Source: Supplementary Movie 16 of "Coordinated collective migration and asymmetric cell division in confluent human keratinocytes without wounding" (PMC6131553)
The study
The authors grow confluent sheets of HaCaT cells, a human epidermal keratinocyte line, deprive them of serum, add serum back, and use live imaging to study cell movement, cell division and how cell contents are shared between daughter cells.

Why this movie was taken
It belongs to the tests of the dyes used to follow organelles. Live HaCaT cells are shown in three panels of the same field: left, TMR-Star (red), a fluorescent Snap-tag ligand used in the study to label the Snap-tagged mitochondrial protein OMP25; middle, LTG (LysoTracker Green, green), an acidotrophic dye used to mark lysosomes; right, the merge, where overlapping red and green appear yellow. There is no nuclear or cell-boundary marker among the labelled channels. The available text does not say whether these particular cells express Snap-tagged OMP25, or whether they were serum-starved and re-stimulated. The file has 10 frames; the frame interval and scale are not given, and no clock or scale bar is visible in the frames shown.

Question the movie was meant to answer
How are the TMR-Star and LTG signals distributed relative to each other in living cells, over time?

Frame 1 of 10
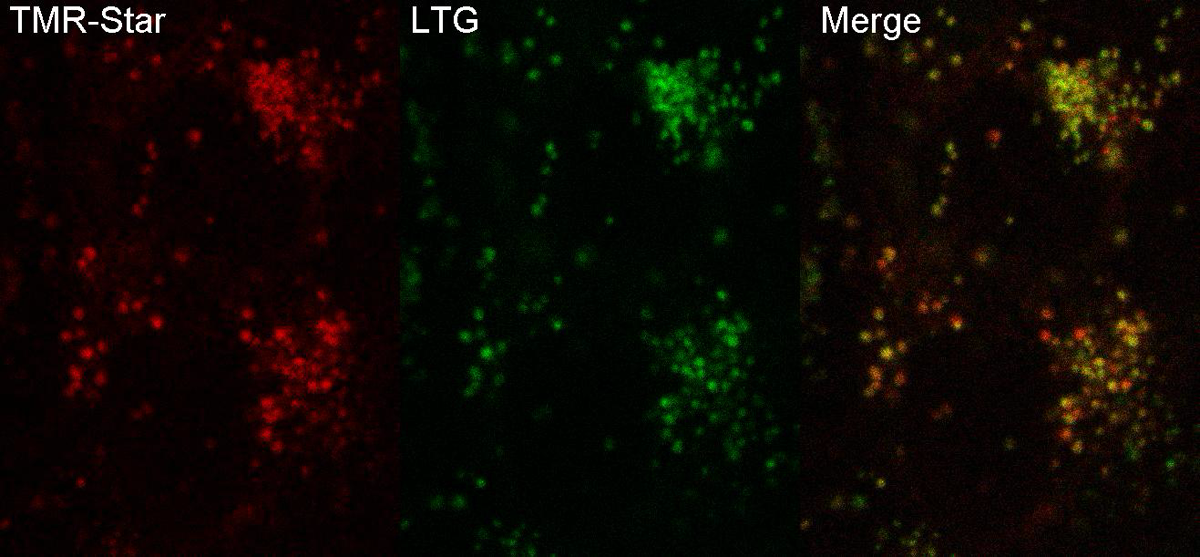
These keratinocytes keep their lysosomes acidic with proton pumps. LysoTracker Green, a weak base, becomes protonated and trapped inside, so it reports acidic lumens, late endosomes included. TMR-Star binds covalently to a Snap-tag. On OMP25, a mitochondrial outer-membrane protein, it should outline mitochondria, which in healthy epithelial cells usually form threads or networks. The movie tests whether TMR-Star stays separate from the acidic compartment or travels with it.

At the start, TMR-Star sits mainly in the acidic organelles: it fills discrete round puncta, most of which also hold LTG, and no mitochondrial network stands out above a faint haze. The lysosomes gather in two dense clusters, with others scattered or in short rows. Such crowding is typical of the perinuclear region, where dynein brings lysosomes toward the microtubule-organizing centre; the organelle-poor areas nearby may be nuclei, but nothing marks them.

The TMR-Star to LTG ratio differs between puncta. Some are strongly TMR-Star-rich, while others, beyond the outer flank of the lower cluster, are bright in LTG with little TMR-Star. Having both extremes argues against bleed-through in either direction as the whole explanation. Lysosomes may differ in dye load or acidity. Free ligand could have accumulated in them, or tagged protein could have arrived by mitophagy; one frame cannot separate these. Slight offsets within some pairs could reflect movement between channel exposures, or touching but distinct organelles.

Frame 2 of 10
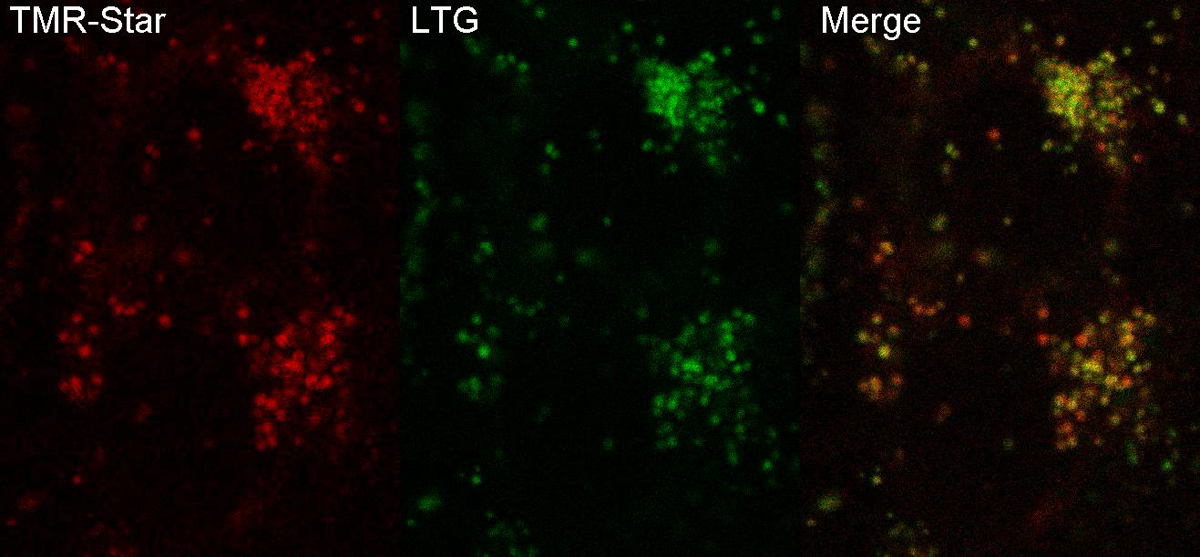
The lysosomes are moving individually while the clusters they form stay in place. Puncta have rearranged within both crowded groups, and two LTG-bright organelles now lie just outside the upper cluster, close to where a single one sat before. They may have moved outward or come into focus from another depth. This mix of local jostling and held position fits lysosomes that switch between tethering and short microtubule runs driven by kinesin or dynein, although no tracks are labelled here.

Most of the rearranged puncta still carry both dyes, which makes chance overlap of separate mitochondria and lysosomes less likely. Above the sparser group on the far side of the lower presumed nucleus, a TMR-Star-rich punctum still sits against a neighbour with more LTG, and each keeps its own balance, so the two have not visibly mixed contents. Nearer that nucleus, another such contact has ended: a bright TMR-Star-rich punctum has lost the LTG-rich neighbour it was touching. It gained no LTG, so the neighbour more likely moved off or left focus than fused with it. The nearby short row of TMR-Star-rich puncta has drawn into a tighter arc without becoming LTG-rich. No mitochondrial network has appeared.

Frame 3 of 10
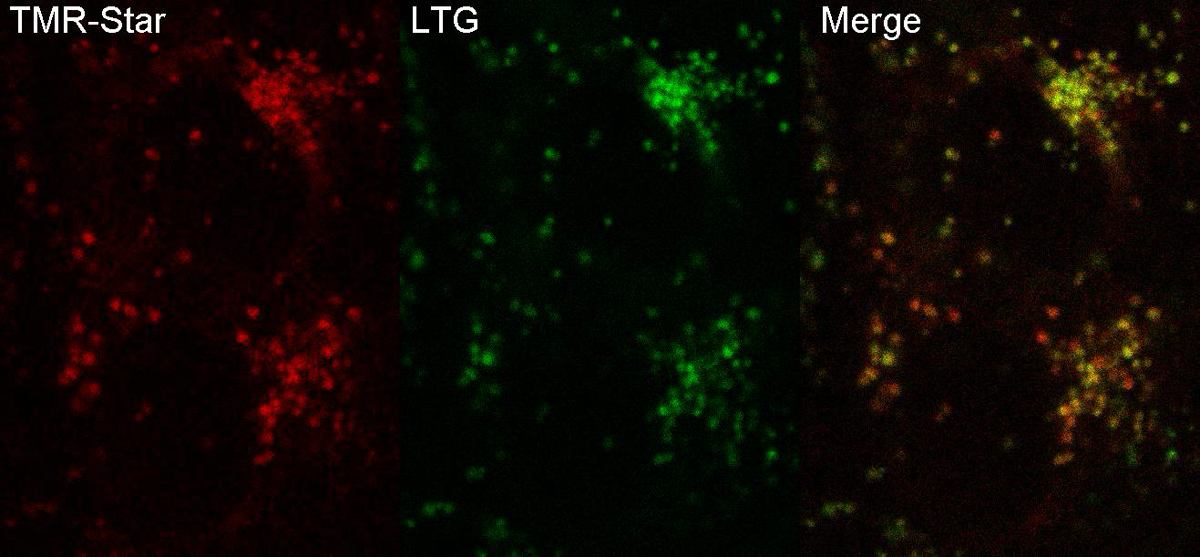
Both lysosome clusters have changed shape while staying in place. The upper one's puncta now taper into a tail along the edge of the organelle-poor area, and others spread outward on the opposite side. That curved edge makes a nucleus a more likely reading of the dark area, with lysosomes packed into the cytoplasm beside it. In the lower cluster, several TMR-Star-rich puncta have extended into a column along the other presumed nucleus. Motor-driven runs along microtubules probably contribute to the reshaping, but a small focus shift could also bring different lysosomes into view.

Both dyes appear in the reshaped clusters, so their overlap survives rearrangement. The TMR-Star-rich row has loosened into more widely spaced puncta that remain poor in LTG, as do the TMR-Star-rich puncta at the border of the lower cluster. These stable differences suggest little content exchange over this interval. A faint TMR-Star band, present from the start, continues beyond the upper tail. It holds proportionally less LTG than the puncta, which fits weak cytoplasmic label better than out-of-focus organelles alone, but it does not resolve into mitochondrial threads.

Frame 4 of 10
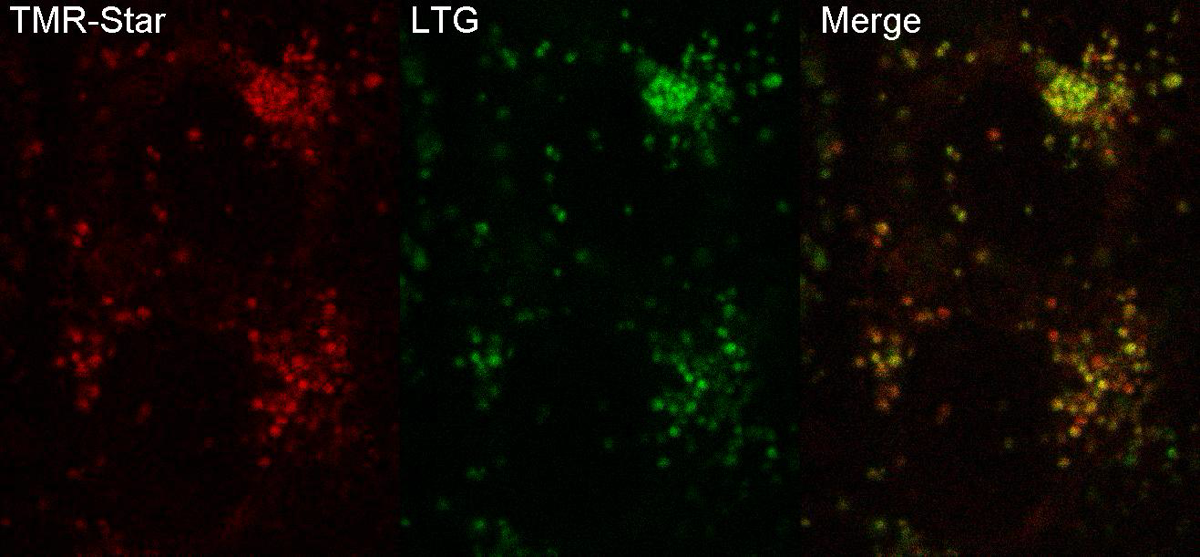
The upper lysosome cluster has drawn into a compact, rounded knot, and its tail along the presumed nuclear edge has broken up into a few separate puncta. Dynein-driven movement toward the microtubule-organizing centre could gather lysosomes this way. However, last frame's tail was blurred and these puncta look sharper, so a small focus change may explain much of the difference. The knot still carries both dyes, and the lower cluster has reshuffled too, losing the column along its nuclear edge.

Individual lysosomes differ in mobility. An isolated TMR-Star-rich punctum and its faint LTG-bearing neighbour hold almost the same position, probably tethered or simply confined. What looks like the same small punctum, still until now, has shifted by about a seventh of the width of the upper organelle-poor area. Its TMR-Star and LTG moved together, which supports both dyes occupying one organelle. If that area is a nucleus, this organelle must lie above or below it.

In the TMR-Star-rich row, the outer puncta remain poor in LTG, as do those bordering the lower cluster, so there is still no sign of contents equalizing. The faint TMR-Star band has dimmed just beyond the former tail but persists farther along the presumed nuclear edge, without resolving into mitochondrial threads.

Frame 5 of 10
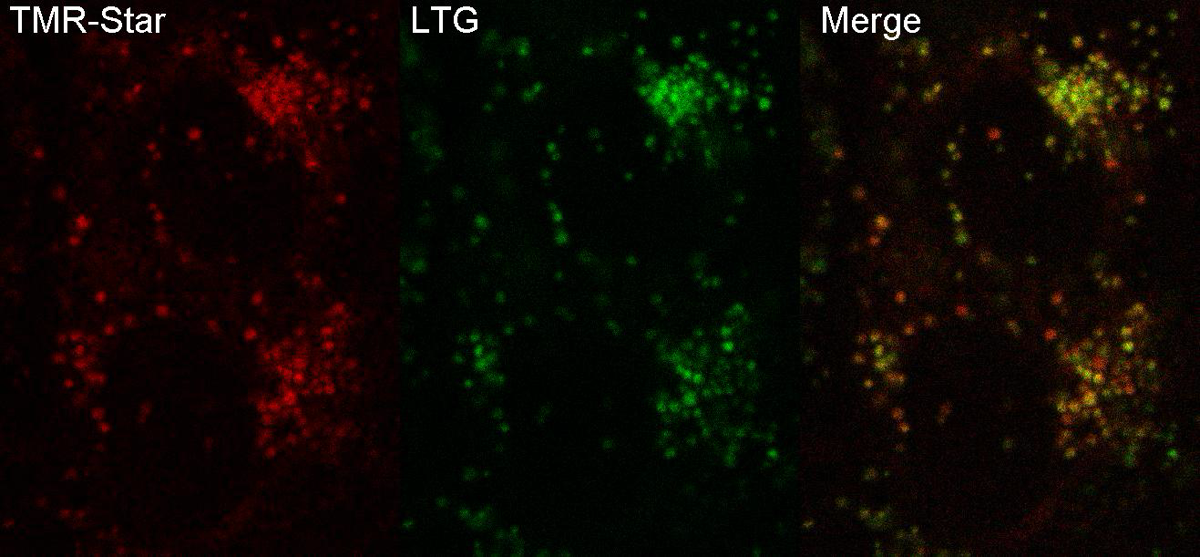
The upper lysosome cluster has loosened again: its rounded knot has become a wedge pointing along the presumed nuclear edge, with more separate puncta on its outer side. The compaction in the last note therefore looks transient, not the start of sustained dynein-driven gathering. Motor-driven runs in both directions, or lysosomes passing through the focal plane, could explain it.

Puncta now trace more of the rims of both organelle-poor areas, including a longer chain beside the upper one and a wider-spaced, mostly TMR-Star-rich arc over the lower one. These rounded outlines strengthen the case that the dark areas are nuclei that exclude lysosomes. The isolated TMR-Star-rich punctum is still nearly fixed, while what is probably the same small dual-labelled organelle has moved again, by about a fifth of the width of the upper area, with both dyes travelling together.

The dyes still overlap within the reshaped cluster, and the TMR-Star-rich pair bordering the lower cluster keeps its low LTG. The lysosomes are moving, but their contents are not visibly equalizing.

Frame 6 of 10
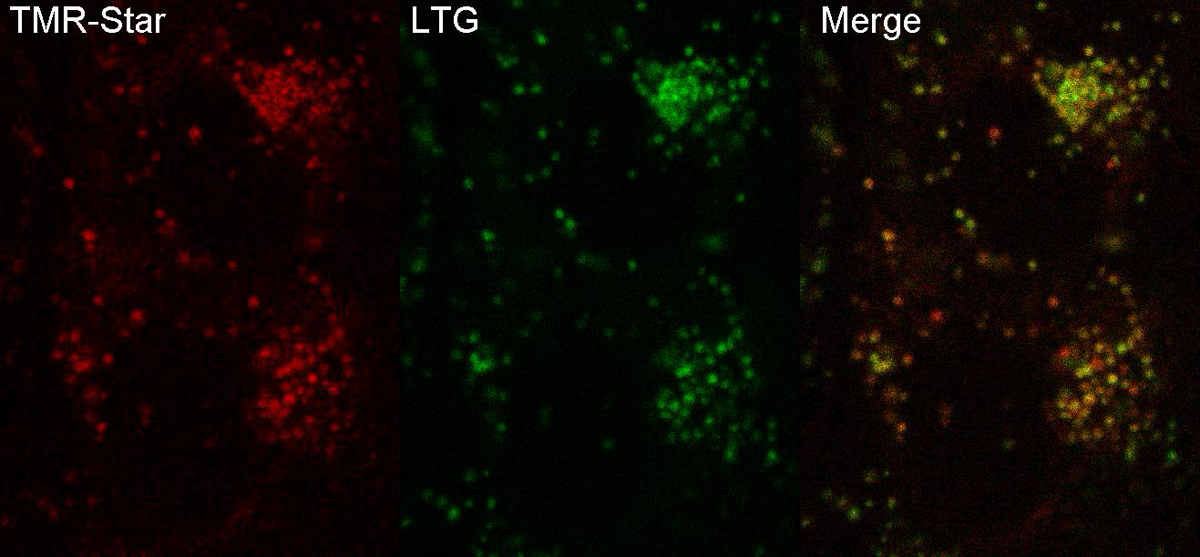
The lysosomes are alternating between moving and holding still. The small dual-labelled organelle that had been crossing the upper presumed nuclear area has nearly stopped, while the chain beside that area has broken in the middle: its upper puncta have spread outward, and two LTG-rich ones remain close together lower along the rim. This stop-and-go behaviour fits brief motor-driven runs separated by tethering or confinement. The upper cluster has kept its wedge shape, so its crowded organelles may be held in place for now. A curved string of puncta above the lower cluster has become more continuous, through movement or focus.

Contact does not appear to mix contents here. Just below the upper cluster, a TMR-Star-rich punctum has held position with an LTG-bearing neighbour now against it, yet the two remain distinct. The nearly fixed isolated punctum also stays poor in LTG. In the TMR-Star-rich arc, some members hold position while others have shifted or left focus. Both clusters still carry both dyes, and no mitochondrial threads have appeared.

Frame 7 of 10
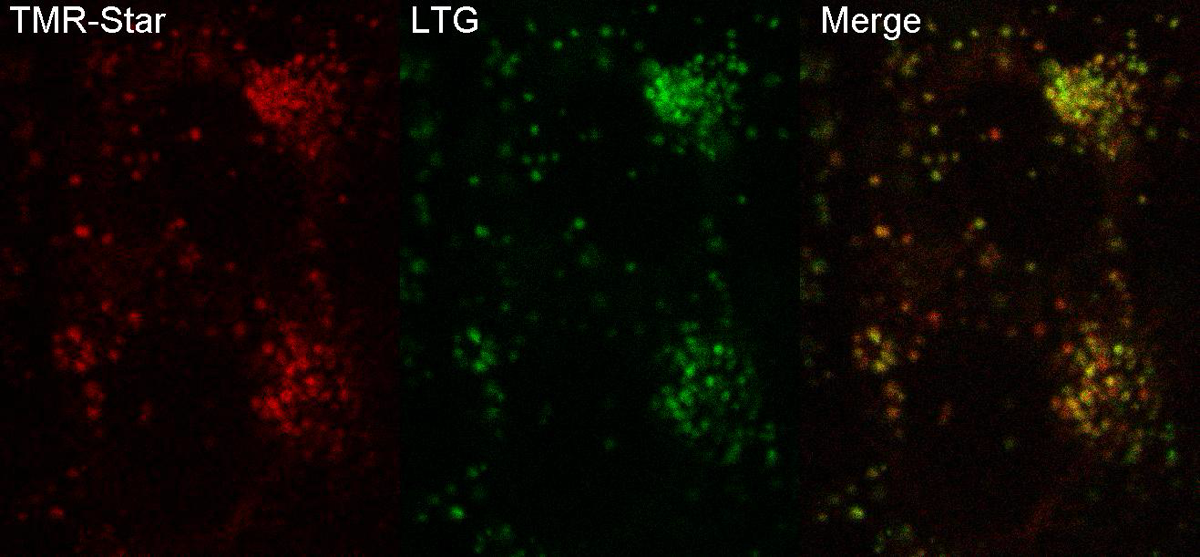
The upper lysosome cluster has reshaped again: the wedge is blunter on the presumed nuclear side, and its looser outer puncta now extend as a tail toward the lower cluster. The hold suggested last time was therefore brief. Beside the upper organelle-poor area, several LTG-bearing organelles have regrouped into a short row, probably through short motor-driven runs, although focus may contribute, since a blurred punctum on the opposite rim has sharpened.

Other organelles barely moved. The small dual-labelled one over the upper area stayed put, and the isolated TMR-Star-rich punctum held its place and its low LTG while its faint neighbour shifted around it. Most of the TMR-Star-rich arc also moved little and stayed poor in LTG.

Two contacts can no longer be followed: the mixed pair below the upper cluster is no longer distinct, and only one of two adjacent LTG-rich puncta remains clear. Fusion, separation or focus loss could explain either. TMR-Star still forms no mitochondrial threads.

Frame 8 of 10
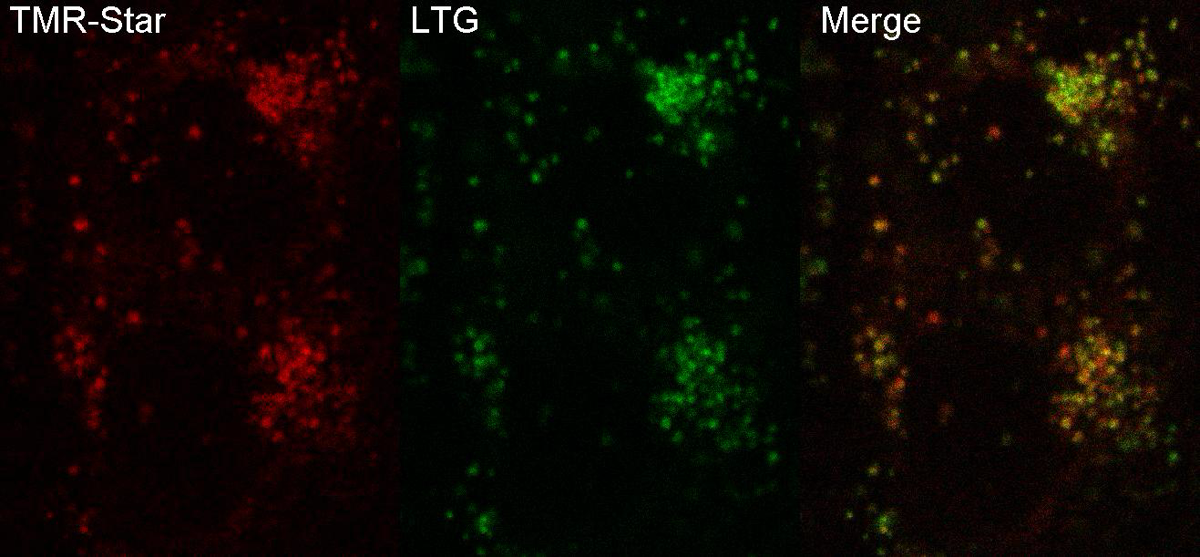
The lysosomes of the lower cluster have reorganized more than those of the upper one. They were a loose, rounded group, but the upper ones have drawn together while others fan out below and away from the presumed nucleus. This probably combines short motor-driven runs with local crowding, though some puncta may have changed focus. Just below the upper cluster, several LTG-rich organelles from its loose tail now sit in a tight knot, and the ring-like group across the lower presumed nucleus has lost its open centre.

Movement remains selective. The TMR-Star-rich arc and the isolated TMR-Star-rich punctum hold position and stay poor in LTG, and the short LTG-bearing row has only kinked slightly.

Between the two presumed nuclei, one LTG-bright punctum has barely moved, yet the TMR-Star-rich spot beside it has switched sides. A separate organelle may have moved around it, or movement between channel exposures may be offsetting the signals of one organelle. Both clusters still carry both dyes, and TMR-Star forms no mitochondrial threads.

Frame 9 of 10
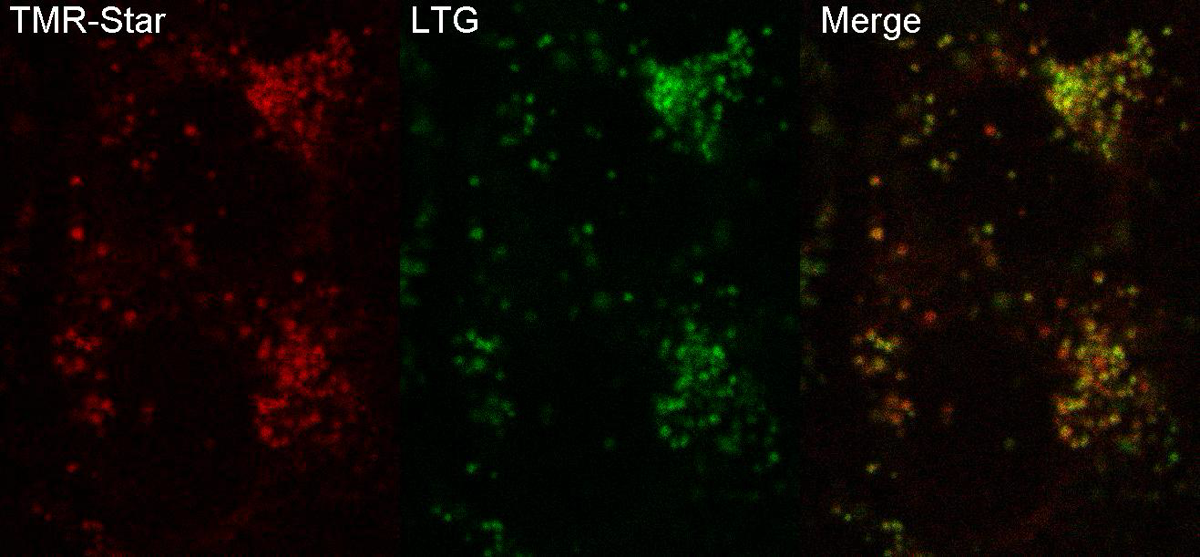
The lysosomes have loosened their latest grouping: the tight LTG-rich knot below the upper cluster has opened into a taper, while outer puncta gather into a second arm, leaving the cluster forked. The knot was therefore short-lived, like the earlier compaction, consistent with brief motor-driven moves in both directions rather than sustained collection. Beside the other rim of the lower presumed nucleus, a continuous string has separated into two groups. The lower cluster's organelles now line its nuclear edge more closely.

The small organelle over the upper presumed nucleus has moved again after its pause. Its TMR-Star, about as strong on this display as its LTG, again shifts with it, which supports both dyes occupying one organelle. A tiny TMR-Star-rich spot has appeared over the same area. Above the lower cluster, a distinct punctum with both dyes has appeared, by transport or by coming into focus.

The isolated TMR-Star-rich punctum and most of the arc stay nearly fixed and LTG-poor. Contents still do not visibly equalize, and TMR-Star resolves no mitochondrial threads.

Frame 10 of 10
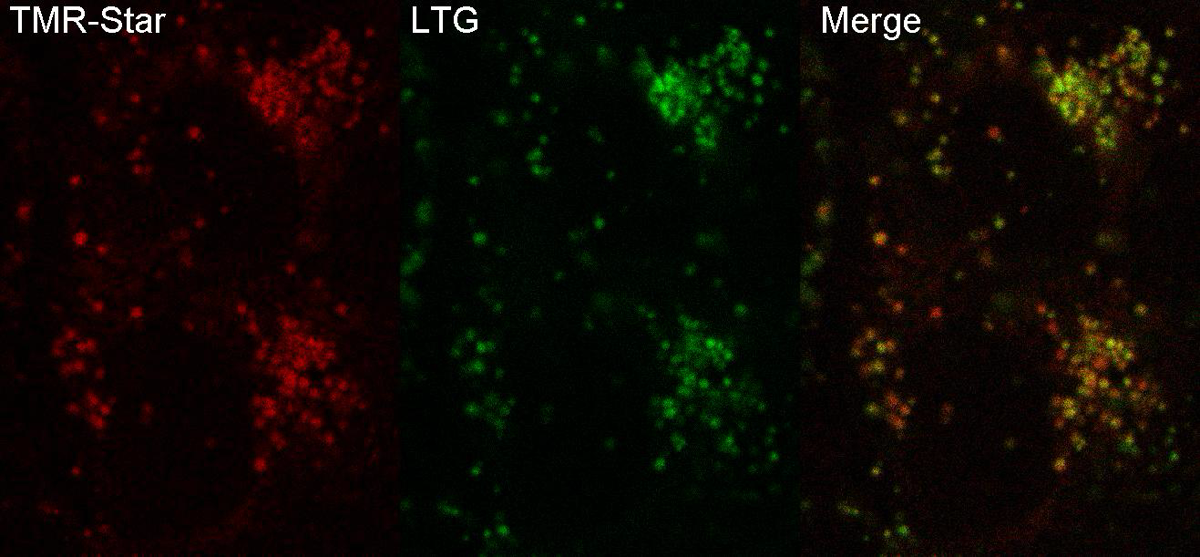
The upper lysosome cluster is splitting into subgroups: its fork has become a rounded knot, a looser outer group and a small ring below. The ring's dark centre may be an unlabelled organelle or simply a gap. Short motor-driven runs and local tethering probably reshape these groups, though organelles moving through the focal plane could contribute.

The organelle over the upper presumed nucleus has paused again. Between the nuclei, the LTG-bright punctum has moved away from its TMR-Star-rich neighbour while keeping its own TMR-Star, which favours two separate organelles over a channel offset there.

The isolated TMR-Star-rich punctum and those bordering the lower cluster remain LTG-poor, even beside LTG-bearing neighbours. Beyond the outer flank of that cluster, a nearly fixed LTG-bright punctum stays just as consistently poor in TMR-Star. Across all ten frames, most TMR-Star puncta share the acidic compartment and no mitochondrial network resolves, only a faint haze and bands around the presumed nuclei. Whether the dye reached lysosomes as trapped ligand or through mitophagy remains open; the LTG-poor puncta may be less acidic or non-lysosomal.

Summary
Keratinocyte lysosomes and late endosomes trap LTG in their acidic lumens. TMR-Star was meant to mark Snap-tagged OMP25 on mitochondria, but here it lies mainly in round puncta, most of them LTG-bearing. The frame interval is unknown, so times are frame numbers.

From frame 1, these organelles sit in two crowded clusters and scattered groups around two dark areas, probably nuclei. The clusters keep their places while their members rearrange. The upper one tapers along the presumed nuclear edge (frame 3), rounds up (4), becomes a wedge (5–6), grows a knot below it (8), forks (9) and divides into subgroups (10). The lower one reshuffles throughout, most between frames 3 and 4; it fans out by frame 8, then again lines its nuclear side. Individual organelles stop and go: one over the upper presumed nucleus is still in frames 1–3, moves in 4 and 5, pauses through 8, moves in 9 and pauses again. This fits short runs driven by kinesin and dynein, which carry lysosomes both ways on microtubules in other cells (PMC9452499), alternating with tethering, although focus changes contribute. Dual labelling persists throughout.

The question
In these cells, TMR-Star and LTG largely share the same punctate organelles, in varying proportions, and the overlap persists as the organelles move. In every frame, 64–69% of detected TMR-Star puncta have an LTG punctum at the same place, against about 7% when one channel is shifted, and 77–86% of LTG puncta have a TMR-Star partner, with no trend. Frames 1, 6 and 10 show this in both clusters; frames 4, 5 and 9 show one organelle carrying both dyes as it moves. Overlap is incomplete in both directions: several puncta, including the isolated one beside the upper presumed nucleus, remain LTG-poor throughout, while one beyond the lower cluster remains LTG-bright and TMR-Star-poor. Simple bleed-through therefore cannot explain the whole pattern, though a partial contribution is possible. The movie does not show why TMR-Star is there. Free ligand trapping is possible, and so is mitophagy: tagged OMP25 has been used to assay delivery to lysosomes (PMC8943179). Snap-OMP25 expression here is unknown. TMR-Star alone is therefore not a safe mitochondrial marker here.

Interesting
First, neighbouring puncta keep different TMR-Star to LTG ratios, and those followed singly hold theirs across the ten frames. Ratios on this display span more than tenfold, and the lower cluster is richer in TMR-Star (median about 1.3) than the upper (about 0.95). Organelles may differ in acidity, age or dye load, with little content exchange. The differences are clear; the cause is uncertain. Ratiometric pH probes, LAMP1 labelling and single-dye controls could test it.

Second, some organelles hardly move while others nearby do, and their mobility does not follow their dye content. The isolated TMR-Star-rich punctum and a faint one over the lower presumed nucleus are nearly fixed, but so is a dual-labelled punctum over the same nucleus and, from frame 3, the LTG-bright one beyond the lower cluster; a TMR-Star-rich arc member shifts between frames 4 and 6. The fixed ones could be tethered lysosomes, non-lysosomal bodies or dye aggregates. Confidence in their immobility is good, but the cause is a guess. Tracking many puncta, with nuclear and LAMP1 markers and before and after nocodazole, would test it.

Third, a faint TMR-Star haze surrounds both presumed nuclei in all ten frames, densest in bands along their rims. Its TMR-Star to LTG ratio is about two to five, against about 1.2 in a typical punctum, so blurred dual-labelled lysosomes are unlikely to be the whole source. It could be weakly labelled, unresolved mitochondria, other membranes or background; confidence in the identity is low. A far-red mitochondrial dye, z-stacks and cells lacking the Snap-tag would distinguish these, and the tag-free cells would also reveal free-ligand trapping.

